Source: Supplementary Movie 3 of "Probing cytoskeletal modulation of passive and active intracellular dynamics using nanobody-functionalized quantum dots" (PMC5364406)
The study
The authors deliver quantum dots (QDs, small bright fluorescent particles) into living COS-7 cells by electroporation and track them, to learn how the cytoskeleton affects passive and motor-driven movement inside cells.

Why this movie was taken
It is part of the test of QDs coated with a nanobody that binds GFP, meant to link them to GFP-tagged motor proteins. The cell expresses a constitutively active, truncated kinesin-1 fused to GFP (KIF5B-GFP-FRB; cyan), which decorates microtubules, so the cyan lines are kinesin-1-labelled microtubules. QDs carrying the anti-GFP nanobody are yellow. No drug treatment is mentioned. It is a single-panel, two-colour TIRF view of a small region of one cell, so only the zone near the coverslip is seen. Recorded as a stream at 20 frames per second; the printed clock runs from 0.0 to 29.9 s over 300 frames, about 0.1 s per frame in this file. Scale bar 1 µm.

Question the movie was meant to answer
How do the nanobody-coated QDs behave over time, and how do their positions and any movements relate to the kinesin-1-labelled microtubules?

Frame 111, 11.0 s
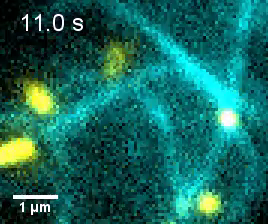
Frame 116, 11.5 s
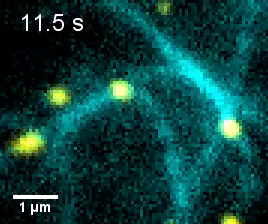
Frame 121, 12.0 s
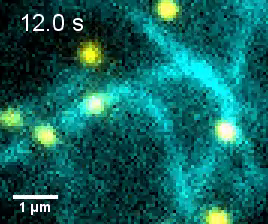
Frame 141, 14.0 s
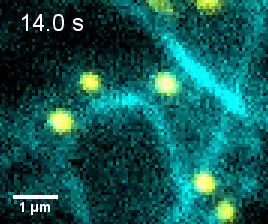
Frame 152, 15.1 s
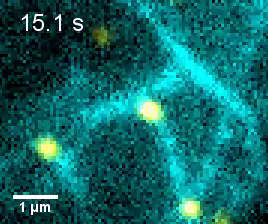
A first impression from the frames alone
Bent microtubule straightens as a stalled, motor-rich QD leaves the bend. Seen: a GFP-rich QD sits at the bend around 11-12 s while the decorated track curves into it. At 12.8 s the track looks broad and frayed and the QD is on its way out. By 13.6 s the track is straight, and it stays mostly straight for the next several seconds while the QD continues down a separate faint branch. Inference: motors on one QD may have held two microtubules together at the bend, so leaving one of them released stored elastic strain. The stall would then be a tug between tracks. An unrelated tether letting go is an alternative.

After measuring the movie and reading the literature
Kinesin track straightens well after its dot leaves
Once in this movie, a motor-carried bright dot left a bend in its track, and about a second later the track straightened and the dot sped up at nearly the same moment, but one event cannot show whether the dot moved the track, the track moved the dot, or neither.

This is one event, and the two tests that could assign its cause, a tubulin label and many nodes with and without QDs, could not be run.

A quantum dot (QD) rides a bright kinesin-1 track, slows at a bend, and turns onto a fainter descending branch. The first reader proposed that the QD had held two microtubules together and that its departure let the bend spring open.

The straightening is real. Curvature is near 0.6/µm before frame 133 and near zero from 134, the largest step of the movie in that metric. But the QD does not look rich in motors, and it left the bend about 1.1 s earlier. It is then over half a micrometre away, too far to bridge the bend (inference). Measures confined to parts of the track change at other frames, 128 and 142, and one metric drops as much near frame 191 with no visible reshaping. Some of the change is brightness moving between a bent and a straight path.

One finding supports a mechanical link. The QD creeps at 0.37 µm/s and then runs at 1.1 µm/s from frame 135 (134-136). Such speed-ups are rare: two in about 40 QD-seconds, so a match this close has perhaps a 2-3% chance (after removing mis-tracked clock digits; chosen afterwards and with few events). A second QD passes the first QD's slow stretch at 0.6-0.9 µm/s, though by then the track was already straight. The order, track then QD, lets the track free the QD as readily as the QD release the track.

Against the QD as the cause, the track was bent in frames 46-64 with no QD seen at the node. Later partial straightening happened with this QD on the bundle, so it is no control. Movie 4, without QDs, shows a kinesin-rich filament turning off a bundle while another continues straight, and the kink keeps changing. The authors describe such undulation; their QD trajectories show uneven speed but no track shape at a node. Ordinary remodelling, with the QD a bystander or moved by it, is most likely.

The nearest paper opened, PMC9730755, has kinesin-1 clusters bending bundles in vitro; PMC3573032 and PMC5461480 treat tug-of-war at crossings of rigid or actin tracks. What remains as new is one timed coincidence, seen in 1 of 2 QDs tracked through this node; its mechanism is untested.

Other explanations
1. QD cross-bridge (about 20%): the QD, with motors on a filament lying along the branch, drags it and then lets go. For: bow grows as QD1 leaves, slow QD then snap (133/134) then fast QD (135±1), speed-up unlikely by chance; QD2 crossed the stretch where QD1 crept at 0.62-0.92 µm/s, so the branch itself is not slow there; a QD carried about six times the single-GFP signal in the authors' assay (several motors is inference). Against: QD is 0.5-0.6 µm from the node at the snap, so the bend itself cannot be bridged; the dragged filament is unseen; straightening slightly precedes the speed-up; bend present with no QD at the node; n = 1.
2. Track moves first and frees or carries the QD (about 30%, part of the best explanation): fits the order (133/134 then 135±1), but the 0.1-0.2 s gap is near the time resolution.
3. Unrelated tether release or a filament end swinging straight (about 35%, part of the best explanation): needs the speed-up to be chance.
4. Brightness redistribution or path choice read as shape (about 15%): metrics disagree on the change frame when restricted (128, 134, 142), and a centroid drop as large occurs without visible reshaping. Against: visible by eye and largest ridge step in the movie.

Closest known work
Nearest opened: PMC9730755 (passages): kinesin-1 clusters bind at least two microtubules and bend bundles in vitro. Same: multi-motor bridging bends tracks. Differs: purified, many clusters. Left as possibly new: one cargo in a cell and a fast release timed with its speed-up, n = 1, cause untested.
PMC5364406 (source, passages opened): kinesin-1 tracks undulate continuously; no link to single QDs.
PMC3573032 (passages opened): simulated tug-of-war at crossings; actin and myosin V, filaments assumed rigid.
PMC5461480 (passages opened): myosin Va liposomes hesitate at actin intersections, tug-of-war; cargo, not track, deforms.
PMC13015778 (passages opened): hypothesis that cargo moves together with moving microtubules; bears on rival 2.
PMC6904222, PMC13159159: search abstracts only, not opened.

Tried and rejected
GFP-rich QD: rejected, follows the track beneath. Speed-up set by place on the branch: QD2 0.62, 0.92, 0.92, 0.61 µm/s against QD1 0.45, 0.36, 1.07, 0.95 in the same bins; QD2 also speeds up from 0.62 to 0.92, so place may contribute. Chance timing: about 2-3%, not rejected; six of 21 tracks in that scan were clock digits, and I removed their 148 windows by hand; its QD1 and QD2 tracks were complete but many other QDs were lost. QD1 track at frames 91-101 jumped between spots and was not used. Movie 4 kink tracker discarded. Last literature search refused, so the literature on kinesin cargo at crossings is incompletely covered.

